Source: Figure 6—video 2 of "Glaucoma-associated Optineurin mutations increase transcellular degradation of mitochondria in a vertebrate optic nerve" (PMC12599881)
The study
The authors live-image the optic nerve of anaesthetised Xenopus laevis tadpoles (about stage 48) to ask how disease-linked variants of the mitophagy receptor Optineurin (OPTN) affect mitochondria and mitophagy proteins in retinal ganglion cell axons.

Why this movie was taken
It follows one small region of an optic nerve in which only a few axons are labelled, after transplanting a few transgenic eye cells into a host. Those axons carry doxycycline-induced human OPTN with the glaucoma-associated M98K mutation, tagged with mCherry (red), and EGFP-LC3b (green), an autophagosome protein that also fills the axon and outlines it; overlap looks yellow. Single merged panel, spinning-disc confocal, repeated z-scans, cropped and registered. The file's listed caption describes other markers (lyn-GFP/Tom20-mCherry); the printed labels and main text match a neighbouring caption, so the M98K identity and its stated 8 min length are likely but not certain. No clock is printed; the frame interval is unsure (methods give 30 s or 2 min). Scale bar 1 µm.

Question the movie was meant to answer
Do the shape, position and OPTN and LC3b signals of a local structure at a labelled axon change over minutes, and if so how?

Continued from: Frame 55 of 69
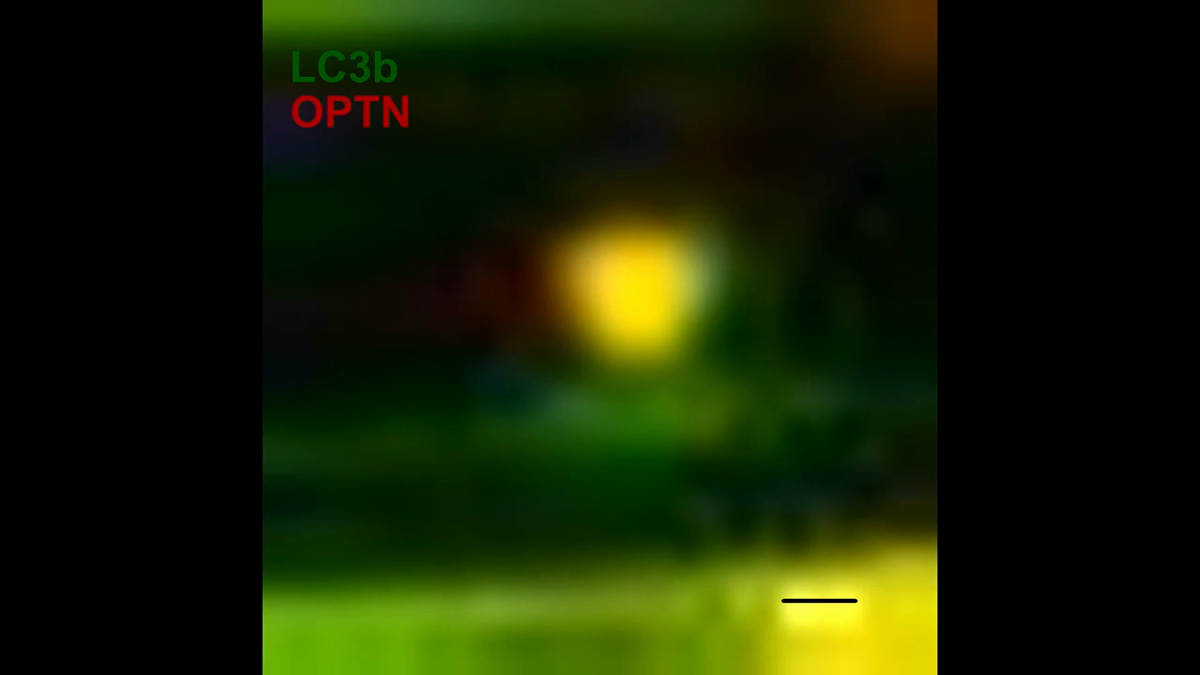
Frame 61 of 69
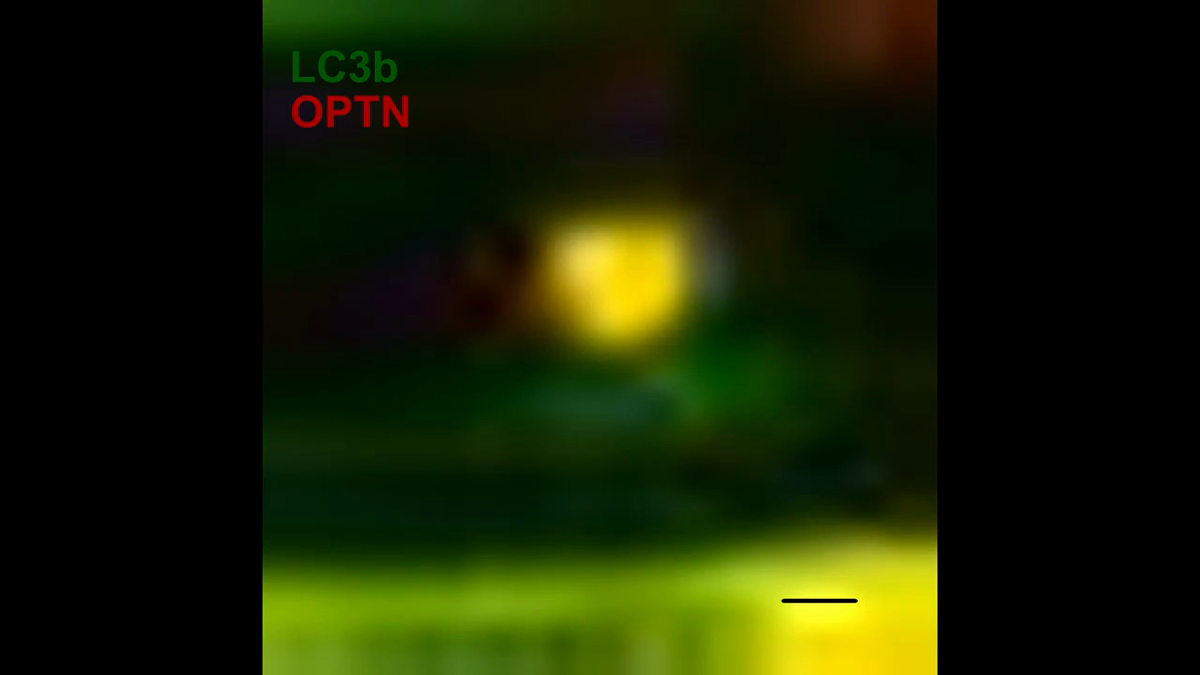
The bulb keeps its concentrated OPTN and LC3b while the LC3b beneath it dwindles further, so it now looks almost isolated. The remaining band fades and breaks up, leaving a faint LC3b patch off its lower flank, perhaps a remnant of the band. The bulb's lower end narrows to a faint point toward that patch, so a fine tether may remain. This third successive loss makes a brief focus fluctuation less likely, and favours drainage or dispersal of material, thinning of a process, or sustained tilt. Separation is more plausible but not shown.

The bulb shifts by about 0.2 µm, partly along the nerve and partly toward the far axon. The thicker axon's edge also moves toward the far axon by about 0.15 µm, so most of this is probably tissue movement, not the bulb travelling. No bridge reaches that axon.

The thicker axon's OPTN holds nearly steady while its LC3b falls back, so its earlier LC3b weighting was not a lasting loss of OPTN. The far axon's LC3b is near background and the near axon remains barely visible. The axon adjoining the body has thus been faint for several scans, either out of focus or truly depleted of LC3b.

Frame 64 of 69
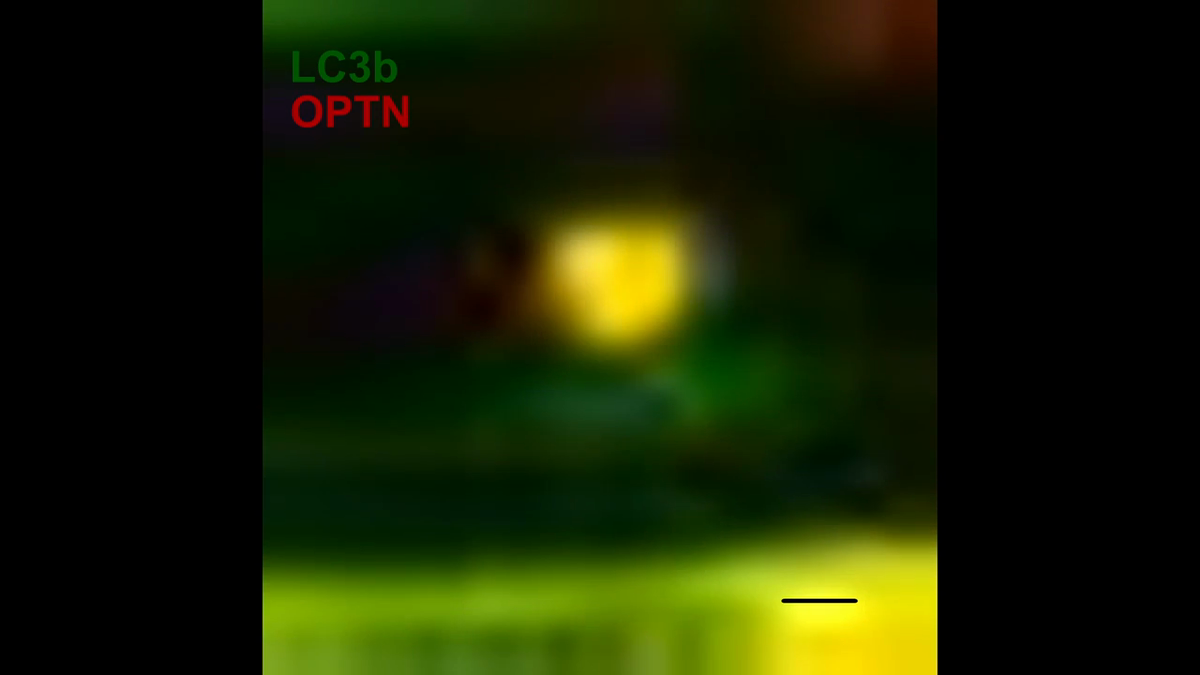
The bulb keeps its concentrated OPTN and LC3b, and neither it, the faint LC3b patch off its lower flank nor the flanking axons visibly change over these three frames. The dim signal around the bulb is also the same, so the frames most likely repeat the scan already described. They do not independently show that the bulb is lastingly isolated or that its protein load is stable in the living nerve.

Loss of LC3b and OPTN beneath the bulb still rests on the earlier successive scans, and drainage, thinning of a process, sustained tilt and detachment all remain possible. A tether too fine or too poor in LC3b to detect would look the same.

The structure has now shown eight distinct states. If the stated 8 min applies, scans are roughly one minute apart and the band has faded over about three of them, but the interval is not confirmed and no firm rate can be given.

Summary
Retinal ganglion cell axons must maintain and clear mitochondria far from their cell bodies. In mitophagy as known from other work, OPTN binds damaged mitochondria and LC3-bearing membrane (PMC11574277). Here a lobed body beside labelled axons starts with a main lobe rich in both proteins and an LC3b-richer second lobe (frame 1). The second lobe becomes a curved band joined to it by a neck (frame 31). Neck and band weaken partly at frame 41, lose about half of their signal at frame 51 and are almost gone by frames 61 to 64, when only a faint point and patch remain. The bulb keeps both proteins and moves only tenths of a micrometre.

The slender near axon, which adjoins the body, loses OPTN early and then most of its LC3b, dimming at frame 21, again at frame 31, and staying barely visible from frame 41. The far axon fades too, while the thicker, OPTN-rich axon stays bright. Changes come in steps: eight scans, roughly one per minute if the stated 8 min applies.

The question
Partly answered. The local structure changes from a two-lobed body (frame 1) to a bulb on an LC3b-weighted band (frame 31), then to a nearly isolated bulb (frames 61 to 64). Its position barely changes. The bulb retains OPTN and LC3b while the band and the adjoining near axon lose both. The bulb becomes slightly more OPTN-weighted through a small drop in LC3b; its OPTN shows no measurable gain, though its brightest part is clipped. Shedding of an axonal outpocketing could look like this, but the movie does not show it: no clear connection to an axon is resolved, and a fine tether could persist. Both thinner axons fade while the thicker one stays bright, which argues against general bleaching, but a depth shift or tilt may explain part of the loss. Without a mitochondrial marker or wild-type comparison, neither mitophagy nor an M98K effect can be concluded.

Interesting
1. The bulb retains OPTN while the band beneath it fades, and the band loses a larger share of its OPTN (about three quarters) than of its LC3b (about three fifths). The bulb may hold bound or membrane-enclosed protein, and the band mobile protein. OPTN could be drawn into the bulb, but no rise there is detected. Confidence is low to moderate, given possible tilt and display clipping. Photobleaching each part, with a depth-matched membrane marker, would test exchange and continuity.

2. The thicker axon keeps an OPTN-rich stretch from frame 1 to frame 64, although its boundary shifts, reaching about 3.5 µm at frame 21 against about 2 µm at the start and end. It could be a stalled mitochondrial cluster or an OPTN aggregate. I am fairly sure it persists, but not what it is. Mitochondrial and ubiquitin labels, compared between wild-type and M98K OPTN, would help.

3. The bulb has an OPTN-biased fringe, facing the far axon in the first scans and then mainly on one flank along the nerve, often opposite an LC3b-biased edge. The later paired offset is under 0.2 µm and looks like movement between channel exposures. The first cap is harder to dismiss, because OPTN and LC3b nearly coincide across the near axon in those scans. Confidence in a real domain is still low. Simultaneous two-channel imaging with bead calibration, then electron microscopy of the same bulb, would decide.

